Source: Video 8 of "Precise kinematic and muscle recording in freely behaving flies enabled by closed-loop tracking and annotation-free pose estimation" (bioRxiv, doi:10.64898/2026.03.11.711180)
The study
The authors build a camera system that follows an untethered adult Drosophila from below, filming behaviour in infrared and muscle fluorescence through the intact cuticle, with software that finds body parts automatically.

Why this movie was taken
It is the control for a recording made with the calcium sensor GCaMP8m. Here GMR74F07-GAL4 drives GFP, which does not report calcium, in the long-tendon muscles (in the femur; they move the claw through a tendon). A small motor vibrates the arena at intervals. Top left: behaviour image with coloured leg-segment masks; top middle: muscle fluorescence; top right: fluorescence with the masks, enlarged, where dark pixels are the 500 brightest used for measurement. Bottom: fluorescence change over baseline (ΔF/F) for each of six legs, in colours matching the masks; yellow bands mark vibration; a vertical line marks the current time. The traces are drawn in full from the start. In this study muscle images were taken at 33 Hz and behaviour at 330 Hz; playback speed and scale bar are not given.

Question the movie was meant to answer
How do the fly's posture and the measured leg fluorescence behave before, during and after vibration when the fluorophore does not report calcium?

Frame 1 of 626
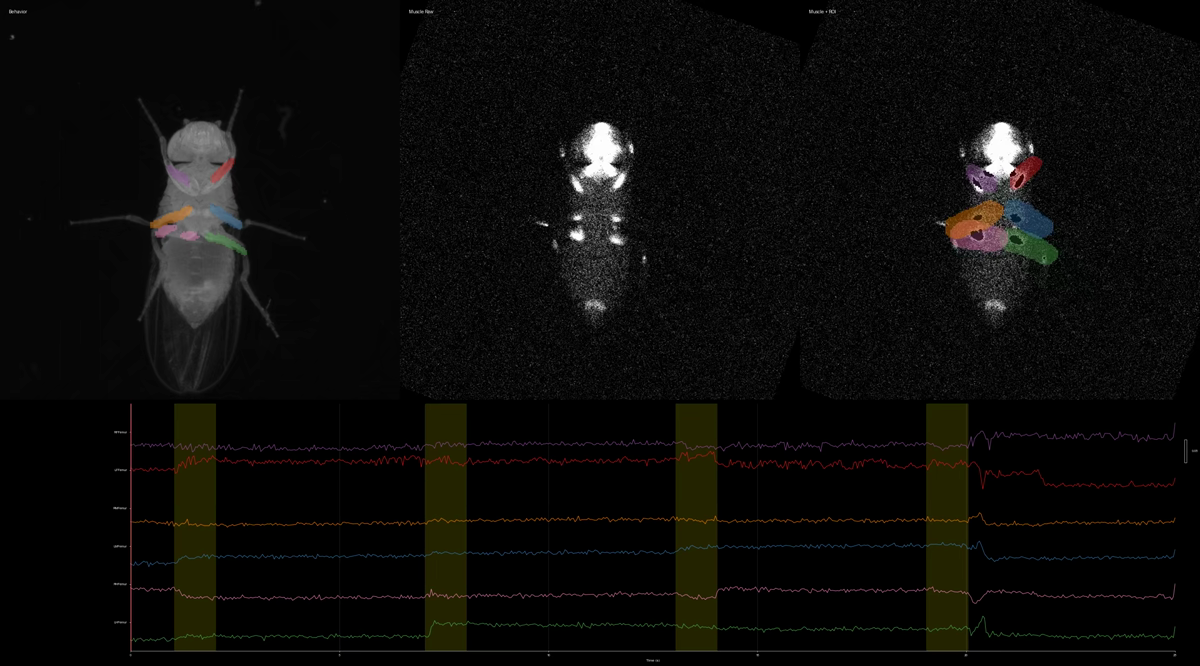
An adult fly, seen from below, stands on six legs. Each femur houses a long-tendon muscle, which pulls a tendon running through the tibia and tarsus to the claw. In flies generally, motor neurons trigger calcium release in such a muscle, the fibres shorten, and the claw grips the substrate. Leg mechanosensors, notably the femoral chordotonal organ, detect vibration and can alter posture and muscle drive.

Here the muscles carry GFP, whose brightness does not report calcium. The experiment therefore asks how much ΔF/F arises without calcium reporting, when vibration makes the fly shift its legs or the muscles change shape, angle or depth beneath the cuticle.

The cursor is at time zero, before the first vibration. The fly is in a wide stance, forelegs forward, midlegs out to the sides, hindlegs back and wings folded over the abdomen; a single frame cannot show whether it is still. GFP is concentrated in compact spots near the body end of the femurs, where the brightest pixels are sampled, so these are probably the long-tendon muscles. The much brighter head and weaker abdominal tip lie outside the leg masks and probably reflect other driver expression or autofluorescence. The head glow touches the foreleg masks, and the masks of one mid- and hindleg overlap, so posture could contaminate those measurements.

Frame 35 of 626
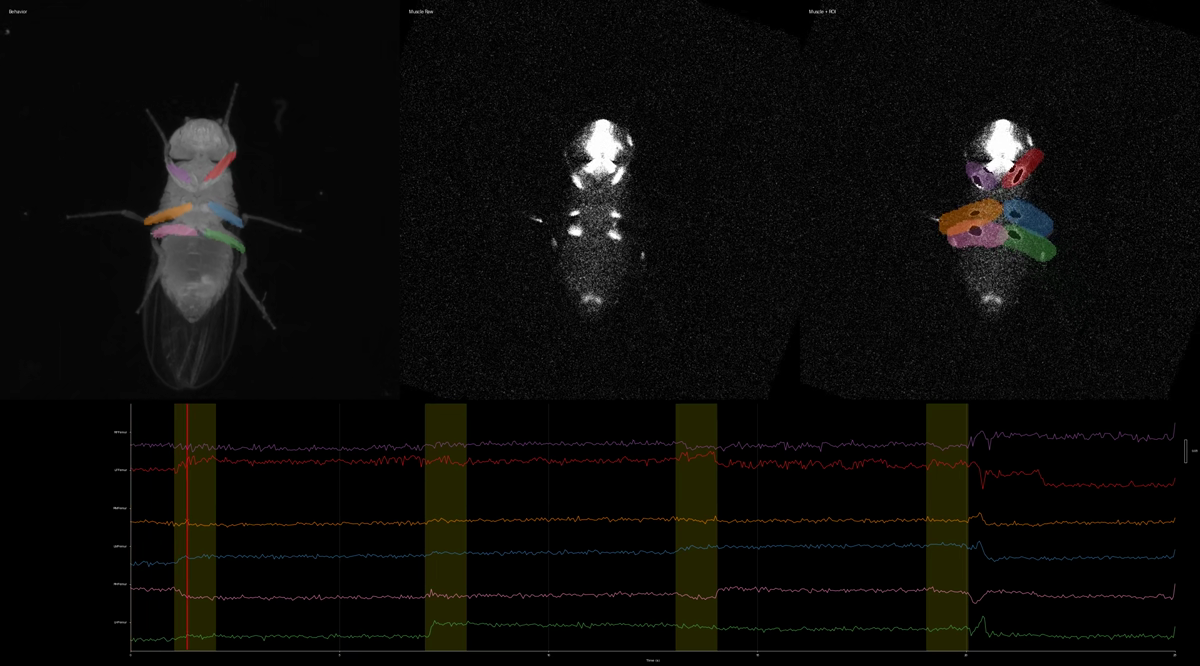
The fly answers the start of vibration with a small brace rather than walking. Through the pre-vibration period it holds its stance, so it was indeed at rest. Soon after onset it draws its right foreleg tip inward and back and shifts its trunk slightly toward the left foreleg, while the other five feet stay essentially planted. Leg mechanosensors probably triggered this adjustment, though direct shaking of the body could contribute.

The planted legs must still change joint angles as the trunk moves: the right midleg and hindleg femurs separate, reducing their mask overlap. At the same time ΔF/F steps up in the left foreleg, rises slightly in the left midleg and falls in the right hindleg. Because GFP does not report calcium, these opposite shifts cannot be read as muscle activation or relaxation. They more likely reflect the changed angle or depth of each muscle beneath the cuticle, changed mask overlap, or, for the foreleg, head glow.

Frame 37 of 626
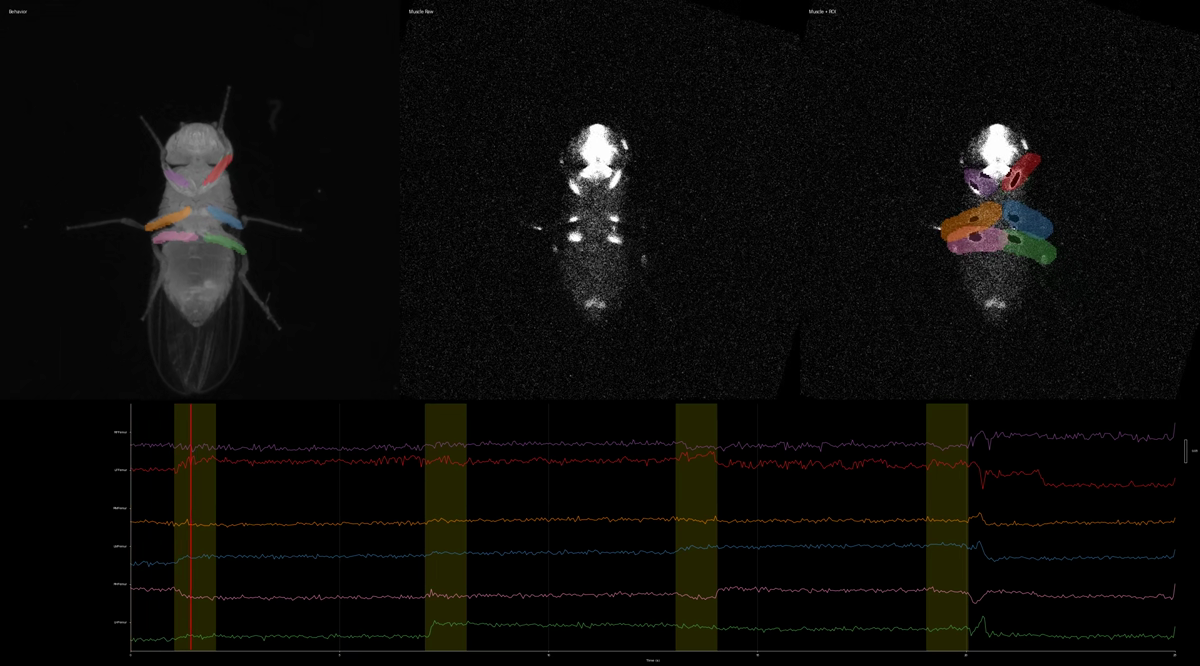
The fly holds its braced stance while the vibration continues, with no new step. Its trunk and all six feet appear to turn together by a few degrees, but specks on the arena turn with them, so this is the view being realigned rather than the fly pivoting. The legs keep nearly the same arrangement relative to the trunk, so the joints have probably changed little.

ΔF/F also stays close to its shifted levels in all six legs. Ongoing shaking is therefore not pushing the GFP signal steadily up or down, which fits the earlier steps having come from the posture change. The long-tendon muscles may be active to maintain grip, but GFP cannot show it.

The forelegs remain the least secure readout: in both, some sampled pixels lie against the head glow, and part of the right foreleg's bright muscle falls outside its mask. This strengthens the earlier concern about contamination.

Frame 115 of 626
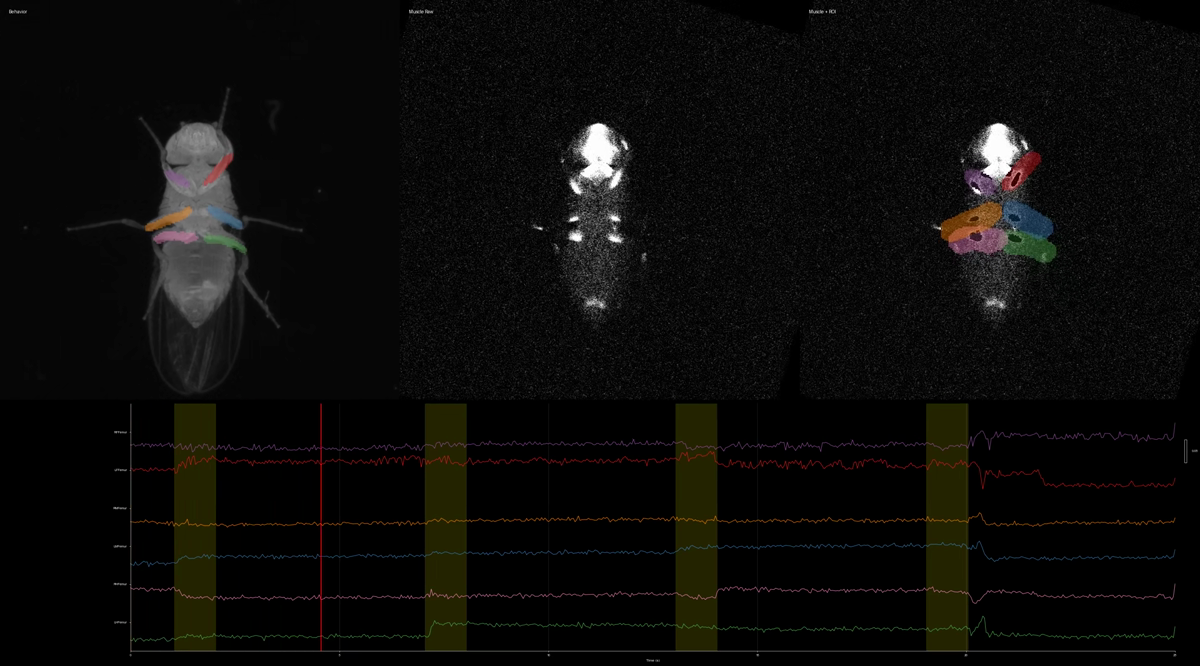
The vibration ends and the fly stays in its brace: through the quiet period that follows, all six feet remain planted and the trunk does not return to its original position. The adjustment therefore outlasts its trigger. The new stance is probably stable enough that the leg circuits have no reason to undo it, with tonic muscle activity, passive joint stiffness and foot adhesion sharing the load; GFP cannot separate these.

The fluorescence shifts persist as well. The left foreleg settles slightly after the vibration but stays above its starting level, the left midleg stays a little raised, and the right hindleg stays low. Vibration itself cannot be what sustains these offsets, since it has stopped while the posture has not changed. This strengthens the view that ΔF/F mainly follows how each femur sits relative to the camera and its mask. It also gives a caution for GCaMP8m recordings: a sustained step after a stimulus need not mean sustained muscle calcium.

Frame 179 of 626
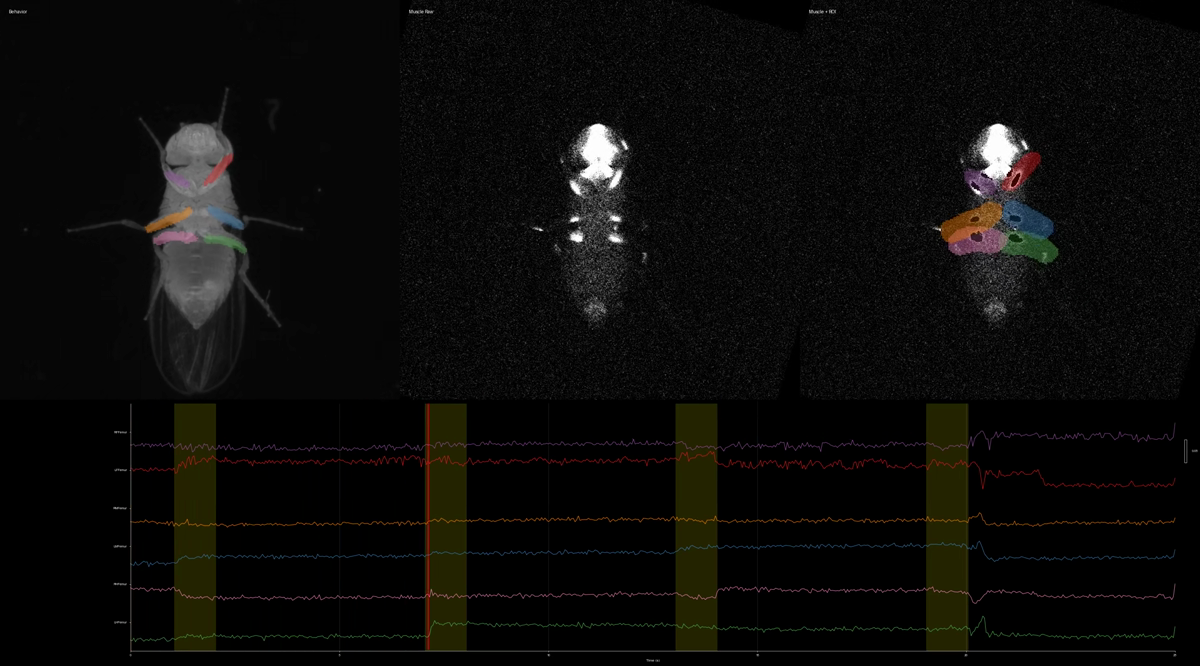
The fly keeps its brace through the rest of the quiet period and into the first moments of the second vibration, with all six feet still planted and the femurs barely moved. So far it shows no new step or clear trunk shift. Only the start of this stimulus has played, too little to judge whether the leg mechanosensory response has weakened.

Standing still does not mean every tissue is still. Before the vibration begins, the compact GFP signal at the abdominal tip dims and becomes more diffuse. The terminal segments probably tilted or retracted, or the hindgut moved, changing the depth of the fluorescent tissue; bleaching alone would not explain the spreading. This lies outside the leg masks.

The left foreleg's ΔF/F also grows more jittery before the vibration, without an obvious step. Tiny head or foreleg movements against the head glow could cause this, again showing that calcium-independent fluctuations need no stimulus.

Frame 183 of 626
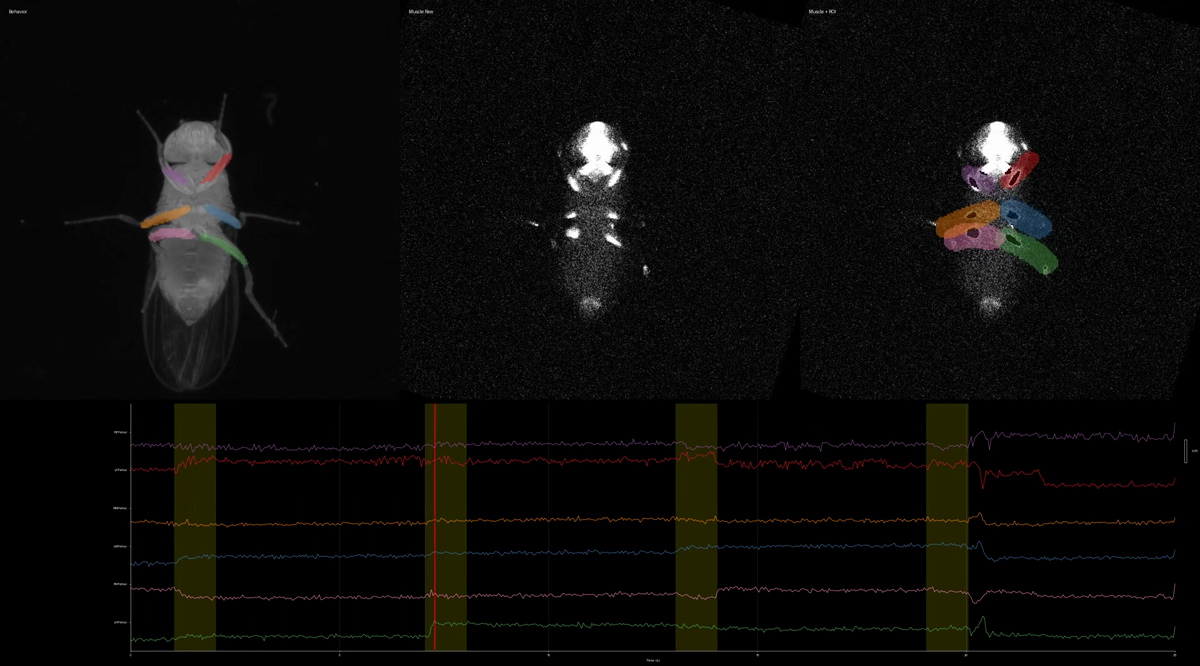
The fly answers the second vibration with two legs at once, within about 0.1 s of onset. It lifts or slides its left hindleg, sending the foot outward and back, then drawing it inward while keeping it farther back than before; the hindleg femur swings rearward and the leg looks straighter. At the same time it draws its left foreleg foot straight back toward the head by roughly a fifth of a head width. The other four feet stay planted, while the trunk shifts slightly backward and the abdomen swings a little toward the right. Mechanosensory input probably triggered this paired repositioning, which may brace the left side as the body settles back. It shows that the fly has not simply stopped responding, although one response cannot test habituation.

Left hindleg ΔF/F steps up with the movement: its proximal muscle spot lengthens along the rotated femur, and a distal femoral spot becomes clearer and contributes sampled pixels. Changed muscle orientation, depth or overlying cuticle could explain the rise; GFP gives no evidence of a calcium transient. Left foreleg ΔF/F barely changes although its foot moved too, probably because its femur turned little. Femur geometry, rather than foot displacement itself, therefore seems to set the GFP signal.

The abdominal-tip GFP also brightens abruptly as the vibration starts, so the terminal segments or hindgut may be responding to it as well.

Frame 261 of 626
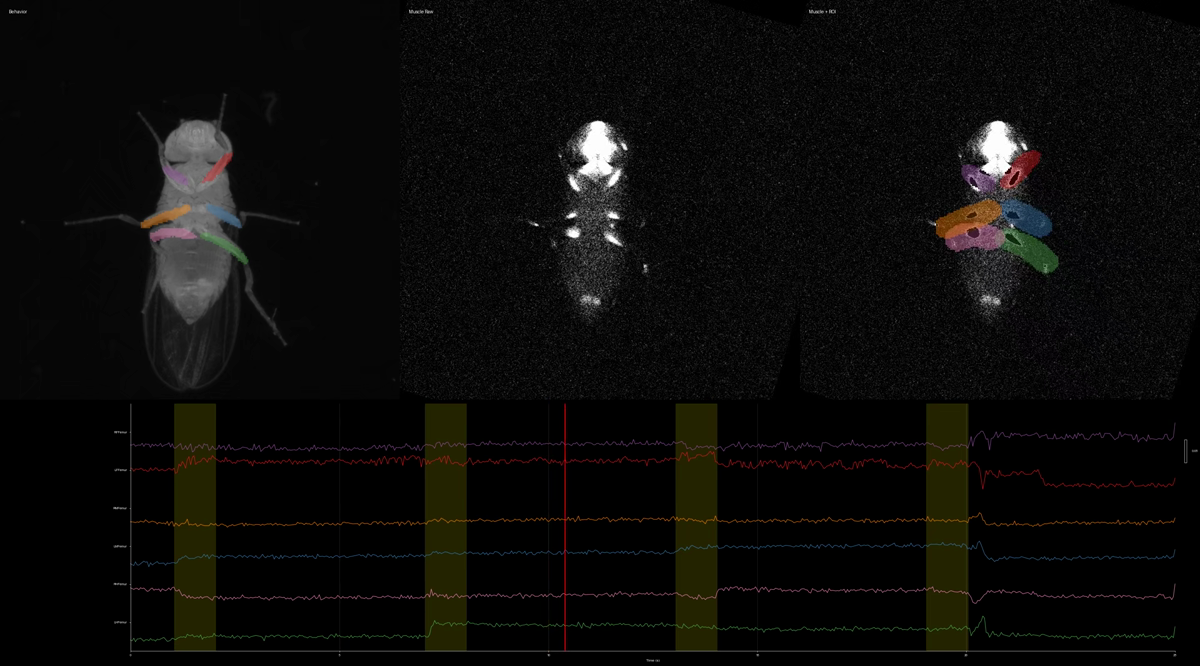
The fly keeps its repositioned left hindleg and left foreleg where it set them down: through the rest of the second vibration and the following quiet period, all six feet stay planted and the trunk holds its place. As after the first vibration, the adjustment outlasts its trigger, so the leg circuits probably treat the new stance as stable.

Left hindleg ΔF/F likewise stays near its raised level after the shaking stops, and the other traces remain roughly flat. A second leg thus shows a lasting GFP offset tied to a maintained posture, without calcium reporting. The left foreleg's jitter eases after the vibration, perhaps because the head and foreleg are moving less against each other.

Meanwhile the abdominal-tip GFP completes the brightening that began at vibration onset, condensing into compact spots within about a second, and it stays bright after the shaking stops. This recovery argues against bleaching and supports reversible movement of the terminal segments or hindgut. Its start with the vibration hints at a triggered contraction or retraction, but one case could be coincidence.

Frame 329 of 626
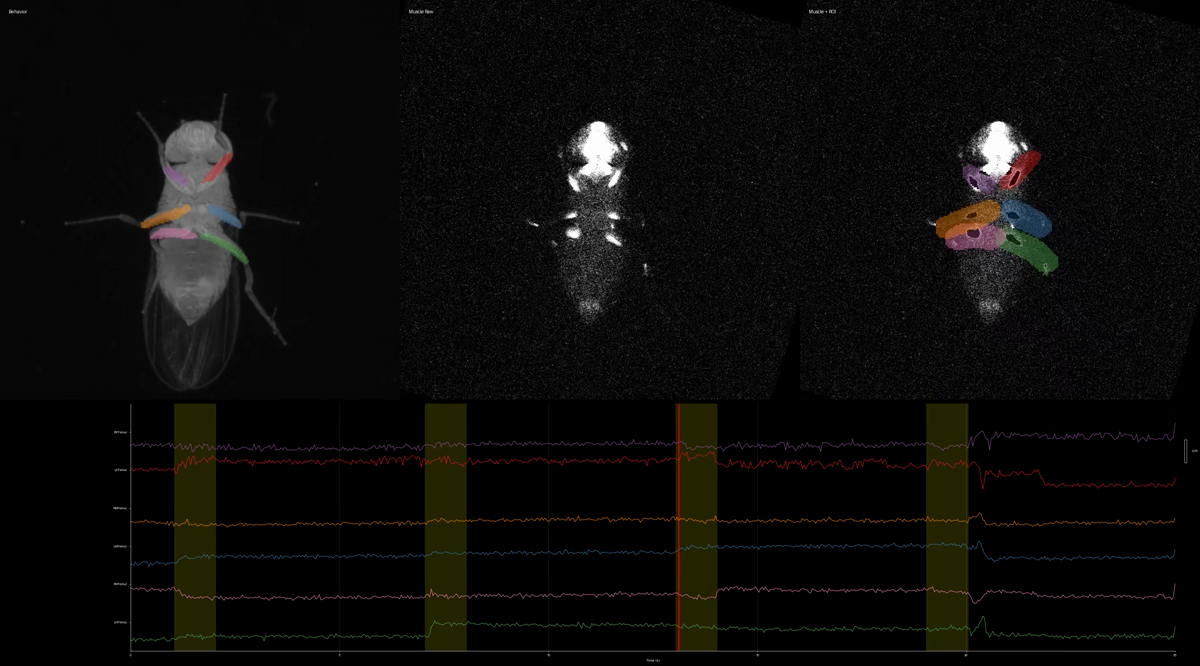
The fly stays at rest in the stance it took during the second vibration: all six feet remain planted and the left hindleg keeps its rearward position until the third vibration begins. Only the first moments of that stimulus have played, with no clear step yet, so its effect cannot be judged.

All six GFP traces remain nearly level, and the left hindleg keeps its raised ΔF/F. That offset has now lasted a whole quiet period with the leg held still, again tying it to maintained posture rather than to ongoing shaking.

The abdominal-tip GFP dims and spreads a second time while the legs stay still, with its paired spots only faintly distinct as vibration starts. This repeat, in a period without vibration, supports recurring spontaneous movement, probably of the terminal segments or hindgut. The leg traces do not follow it, so it is probably a local movement rather than a whole-body shift or a general change in illumination.

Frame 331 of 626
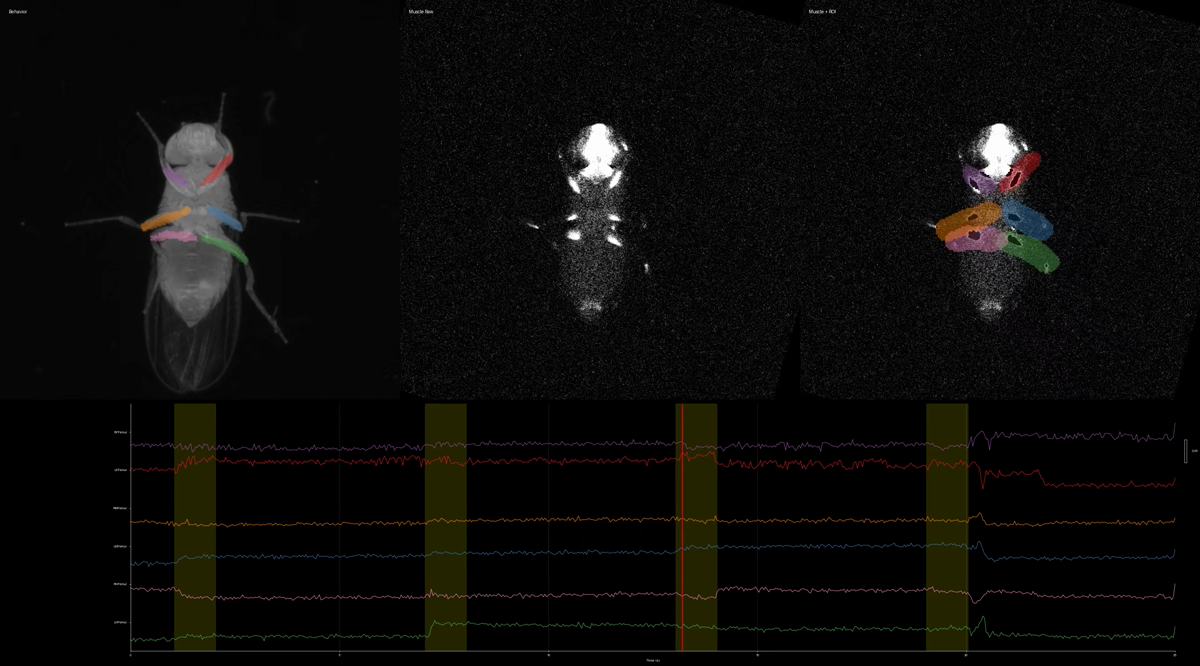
The fly meets this vibration, in its opening moments, with a very small postural adjustment and no step. All six feet stay planted, while the head and front of the trunk settle slightly backward relative to the foreleg feet, so the planted legs must flex a little. Leg mechanosensors may be triggering a slight brace, but passive shaking could produce so small a shift, and the view realigns slightly here as well.

Left foreleg ΔF/F rises with this settling and left midleg ΔF/F begins a slower climb, while the right foreleg has not yet changed. Neither left foot moves, so a shift of the trunk over planted feet can alter these GFP signals by itself, probably through head glow moving relative to the foreleg mask or small changes in femur angle and depth; GFP cannot report calcium. The left hindleg, which moved during the second vibration, keeps its place and its ΔF/F stays nearly level. The legs thus respond differently to successive vibrations, though three stimuli cannot establish habituation.

The dimmed abdominal-tip GFP starts to brighten at this same moment, as it did at the previous onset.

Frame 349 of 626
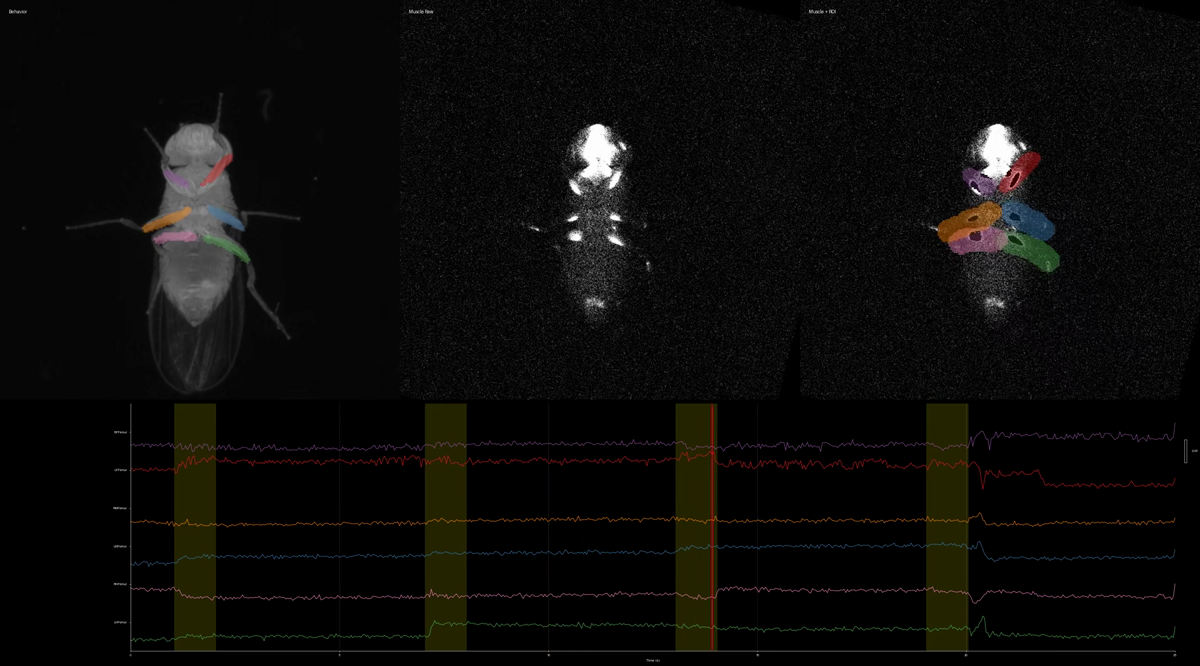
The fly continues adjusting its front end during this vibration, drawing its right foreleg foot inward and back about a quarter of a second after onset, the same leg and direction as in its first response. The other five feet stay planted, and the slight turn of the whole body matches realignment of the view. Leg mechanosensors probably drove this small repositioning, whether the foot slid or briefly lifted. It shows that the foreleg response has not disappeared after repeated stimulation.

Right foreleg ΔF/F dips as its own foot is drawn in and stays slightly low, its bright muscle extending beyond its mask. The left foreleg, whose foot does not move, gives the larger GFP change: its ΔF/F dips briefly as the right foot moves, then climbs toward the end of the vibration. Left midleg ΔF/F creeps up as well. A leg can therefore show its strongest signal while another leg steps, which favours small trunk or head shifts and mask errors over muscle activity.

The abdominal-tip GFP finishes brightening and condenses into spots within about half a second of onset. Both recoveries have now begun within about 0.1 s of a vibration starting, so the stimulus probably triggers a tissue movement there, although two cases could still be coincidence.

